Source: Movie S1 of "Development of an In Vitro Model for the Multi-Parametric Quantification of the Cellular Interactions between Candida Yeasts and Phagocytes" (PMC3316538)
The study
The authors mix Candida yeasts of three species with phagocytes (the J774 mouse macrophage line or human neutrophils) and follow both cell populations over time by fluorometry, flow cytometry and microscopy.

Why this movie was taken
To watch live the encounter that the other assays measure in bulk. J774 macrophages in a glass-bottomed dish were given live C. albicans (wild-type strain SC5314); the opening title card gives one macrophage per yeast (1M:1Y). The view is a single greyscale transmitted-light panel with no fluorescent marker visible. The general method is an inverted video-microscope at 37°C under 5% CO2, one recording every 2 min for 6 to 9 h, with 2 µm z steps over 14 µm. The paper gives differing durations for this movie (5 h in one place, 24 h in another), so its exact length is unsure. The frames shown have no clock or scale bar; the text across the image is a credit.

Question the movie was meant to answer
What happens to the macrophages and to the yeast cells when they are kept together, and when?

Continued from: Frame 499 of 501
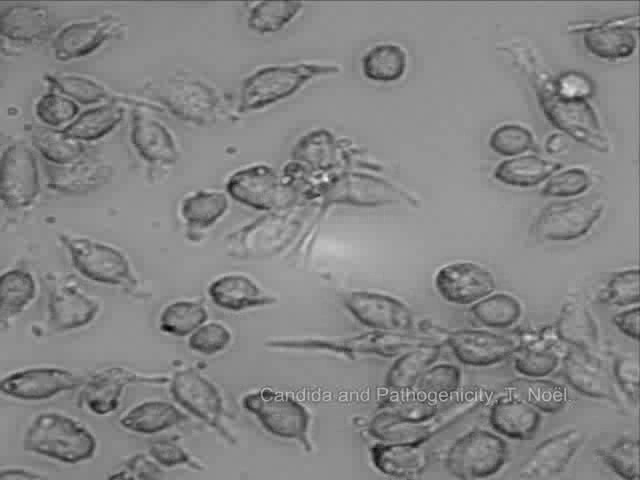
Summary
Macrophages capture *Candida* by pushing actin-driven membrane around it, while the fungus answers by turning from yeast into hyphae too long to enclose. No frame carries a clock, so times are frame numbers. The movie holds about 113 recordings, each shown for about four frames.

Early on (frames 65–153), yeasts settled in two waves; J774 cells captured most of the first, and one macrophage became blebbed without a visible hypha. By frame 199 several uneaten yeasts had germ tubes. Between about 203 and 275 macrophages reached and probably engulfed most of these one by one, and the long-surviving curved one by about 334.

Meanwhile probable hyphae grew inside the eaters. From about 231 a spindle-shaped macrophage was drawn out along a stiff rod, doubling its span by 364. At 303–323 one macrophage fell apart around a straight rod, and by 405 a central one did the same around two. Neighbours gathered there by 483 without enclosing the filaments. At 499 several probable hyphae protruded, yet many macrophages still crawled with smooth outlines.

The macrophages also divided, not always well: two daughters formed by about 253 both blebbed at about 276–280, and a furrowed cell (330) fused back by 409.

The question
The movie answers it largely in order: capture of settling yeasts, free germination by frame 199, capture of the germinated ones by 334, hypha-associated macrophage collapse from about 303–323, and incomplete containment through 499. Neither side had clearly won by the end.

Clock times are estimates. If the general 2 min interval applies, the movie spans about 3.7 h: germ tubes by about 1 h, the first hypha-linked collapse just after 2 h, the central collapse at about 3 h. A 5 h movie would stretch these by about a third. The failed division lasted about 20 recordings, 40 min at 2 min each; fusion took 44.6 min on average in other work (PMC3430961), which argues against 24 h. The delay between mixing and the first image is unknown.

Without markers, engulfment cannot be separated from overlap, hyphae from some cell processes, or apoptosis from pyroptosis. Whether internalised yeasts were killed is also unseen. Frames 199, 231–364, 303–323, 330–409 and 405 carry most of the evidence. Many small dark specks sit at the same places in the movies of the other two species; they are dirt in the optics and not yeast.

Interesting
1. *Probable hyphae stretch their hosts well before lysis.* The spindle-shaped macrophage lengthened steadily along its rod (231–364) and broke up only around 401–417. Membrane reserves or repair might let it tolerate this. I am moderately confident. Test with a membrane dye, a fungal wall stain and propidium iodide, comparing wild-type with filamentation-defective and candidalysin-null strains.

2. *Macrophages gather around the collapsed central cell and its filaments (405–499).* Signals from the dying cell or exposed hyphal wall could attract them; random crowding is possible. Confidence is low to moderate. Track cells for directional bias, add apyrase to degrade released ATP, or block Dectin-1.

3. *A macrophage fails to finish dividing (330–409).* A hypha lying across both daughters could block abscission; this is common in J774.1 cells with live *C. albicans* and was not seen with a filamentation-defective mutant (PMC3430961). Confidence is moderate to high for failed division, low for a hypha as its cause, because none is clearly seen. Label membrane, microtubules and fungal wall, and compare a yeast-free dish, which would also show whether the paired death of daughters (276–280) needs the fungus.

